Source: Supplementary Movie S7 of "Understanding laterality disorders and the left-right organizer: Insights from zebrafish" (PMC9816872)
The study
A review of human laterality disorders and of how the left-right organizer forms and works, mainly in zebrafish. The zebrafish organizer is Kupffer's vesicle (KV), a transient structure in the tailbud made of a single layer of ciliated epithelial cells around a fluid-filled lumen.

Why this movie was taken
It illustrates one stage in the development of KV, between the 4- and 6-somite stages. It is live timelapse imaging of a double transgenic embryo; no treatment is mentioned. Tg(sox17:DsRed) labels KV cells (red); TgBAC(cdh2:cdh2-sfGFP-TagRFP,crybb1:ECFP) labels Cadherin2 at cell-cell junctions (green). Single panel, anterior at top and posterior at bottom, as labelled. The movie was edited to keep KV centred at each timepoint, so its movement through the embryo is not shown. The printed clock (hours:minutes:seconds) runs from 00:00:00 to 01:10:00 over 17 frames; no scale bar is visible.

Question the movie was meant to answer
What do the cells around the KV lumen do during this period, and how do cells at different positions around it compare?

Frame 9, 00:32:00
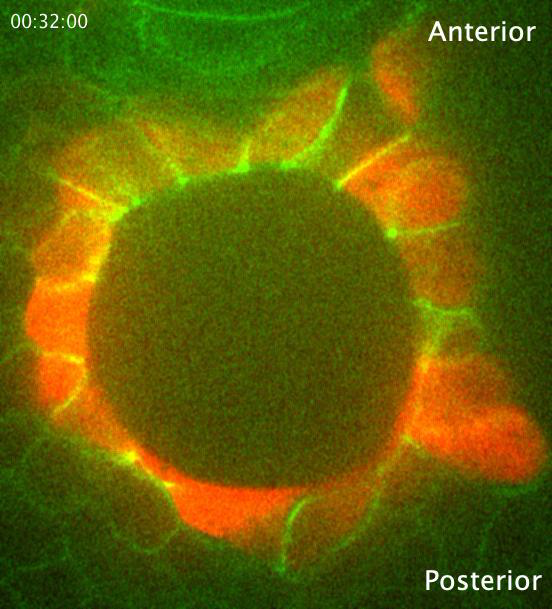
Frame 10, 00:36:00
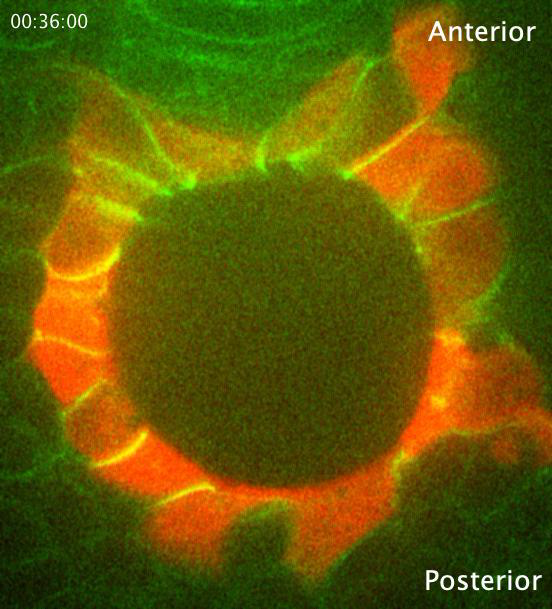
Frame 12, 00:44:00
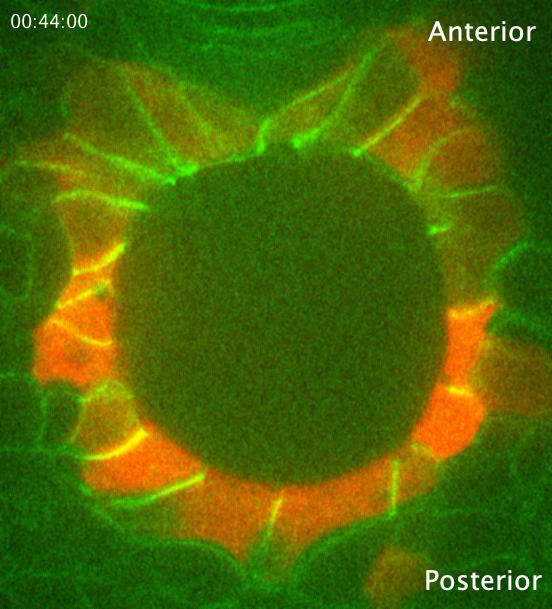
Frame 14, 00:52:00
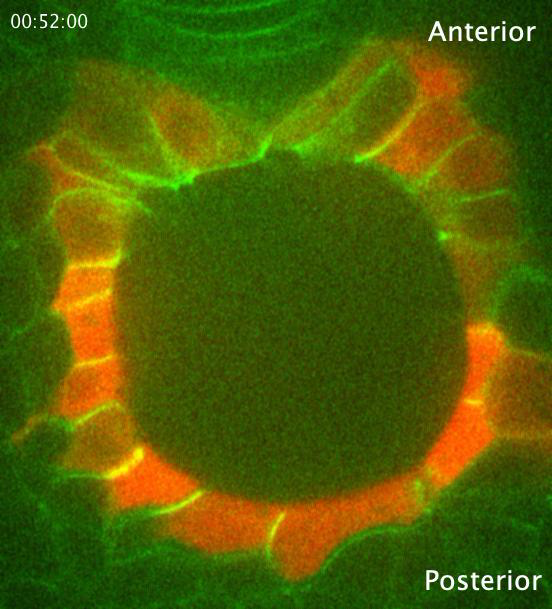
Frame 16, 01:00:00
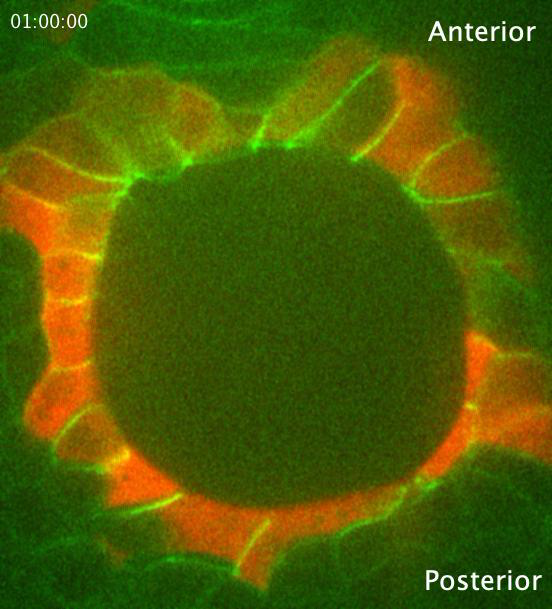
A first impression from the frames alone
The tallest cells flank the anterior midline; the midline itself is a notch. Seen: from about frame 10 the outer edge of the KV wall dips in a V at the anterior midline, where labelled wall is short or sparse, while the anterolateral shoulders project far forward on both sides. A milder version is visible in frames 1 and 2. Established: anterior cells become columnar and tightly packed, and the notochord lies next to KV. Inference: a two-pole description may hide a pattern with two height peaks. Notochord or matrix at the midline may block basal expansion and push cell volume into the shoulders, while contacts converge at the lumen. The notes treat the shoulders as the anterior wall and do not explain the notch.

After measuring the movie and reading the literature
Zebrafish organ's front wall dips at midline
In one optical slice of one zebrafish embryo, the wall of the left-right organizer is thicker on both sides of the front midline than at the midline itself, but the dip comes and goes, so it may partly reflect the level at which the organ was sliced.

What decides this question could not be tested here: there is no 3D stack, no notochord or matrix marker and no second embryo at this stage. What follows is one embryo in one optical plane.

Kupffer's vesicle is usually described by two poles, tall packed cells in front and low spread cells behind. The reader saw a dent in the front wall at the midline with tall shoulders beside it. The outline is there. Both shoulders are thicker than the midline, sides and back in 17 of 17 frames. In 8 of 8 frames from 10 to 17 the midline is about 0.4-0.6 of shoulder thickness and is the deepest dip on the ring. Text and weak label do not account for it; it holds at edge thresholds 0.3-0.6 but not reliably at 0.7.

Several measurements narrow the claim. The dent is already strong in frame 1. In frames 4-9 deeper dips lie elsewhere, and in 4-8 the midline is about as thick as the side walls. It shallows again in frames 15-17, when the midline is thicker than the back wall. Thickness was measured in angular windows, not cell by cell.

The cause is open. The notochord is known to abut this wall, and its laminin and fibronectin are needed for remodelling; earlier work proposes that notochord or matrix pins the anterior cells. Cells leaning around Cadherin2-rich tissue in front fit a wall moulded on the notochord end. I could not show that the notch lines up with the notochord: my brightness centroid was uninformative. Whether cell volume is pushed sideways is also untested. The left shoulder is similar early and late, but it rises from 90 to 121 px between frames 9 and 10 as the notch deepens.

That jump takes one 4-minute step, the same step at which the posterior wall changes most, and the midline cells in view change between frames 8 and 10. A shifting or tilted slice is therefore as likely as a true 3D notch. Tall midline cells just above or below this plane are not excluded.

Replication is not established. Video 6, earlier and without axis labels, ends with a concave top edge, but its midline is clearly below its side walls only in the last frame. Video 4 looks round.

The source paper draws a smooth front, and its photograph of this stage is cropped at the edge needed. Dasgupta 2018, the nearest paper opened, pools cells by half. What may be new is the dip within the front half, but Compagnon 2014 and Wang 2012 were not read. A height-by-angle map in existing 3D stacks would settle it.

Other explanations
1. Optical-section effect (about 45%): the plane cuts a tilted KV at changing levels. For: rounded midline cells seen in frames 4-8 are gone by 9-10; the left shoulder jumps from 90 to 121 px in one 4-min step, 9 to 10, the step where posterior similarity is lowest of all (0.69); cilia are densest in the anterior-dorsal corner. Against or weak: anterior similarity at 8-9 (0.76) is matched by 14-15 and 16-17 (0.75), so it is not a unique break. Lumen width is 306, 331, 324 and height 312, 316, 324 px in frames 8-10, which rules out only a large shift. Needs a stack.
2. Ordinary irregularity, a short cell or a seam between two groups (about 10%). For: one embryo, and dips of 31-59 px occur elsewhere on the ring in frames 1-9. Against: nothing elsewhere exceeds 25 px in frames 10-17.
3. Dim label, saturation, text or segmentation: unlikely for frames 10-17, with instability at the strictest threshold noted.
4. A newly emerging two-peak remodelling programme: spoken against by the notch already at frame 1.

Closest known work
Nearest opened: PMC5800858 (Dasgupta 2018; passages; figures and videos not seen). Same: middle-plane KV, anterior cells longer than posterior from 4-6 somites, notochord interfacing with anterior cells and proposed to pin them, fibronectin around notochord and anterior KV; it cites Compagnon 2014 for matrix restricting anterior cell shape. Differs: in the passages read, cells are pooled by anterior and posterior half. What is left as new: a midline dip with two shoulders within the anterior half, in one embryo and one plane.
Also opened: PMC4980428, cilia densest in the anterior-dorsal corner, nothing found on wall height; PMC12148018, anterior mitoses, not cell height; source PMC9816872.
Not read: Compagnon 2014, Wang 2011 and 2012, Erdemci-Tandogan 2018, Sanematsu 2021 (not returned by the searches). A figure in any of them may already show it.

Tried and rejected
First segmentation placed the lumen edge too far in; discarded and replaced by an edge path checked on overlays. Radial obliquity: shortest-distance thickness gives the same result. Label text masked. Threshold sweep: stable to 0.6, unstable at 0.7. Notochord alignment by green centroid: uninformative because of its fixed window. Frame-similarity test for a plane jump: suggestive posteriorly, not unique anteriorly. Video 6 comparison biased by using maxima. Nine literature searches found no map of KV wall height against angle.

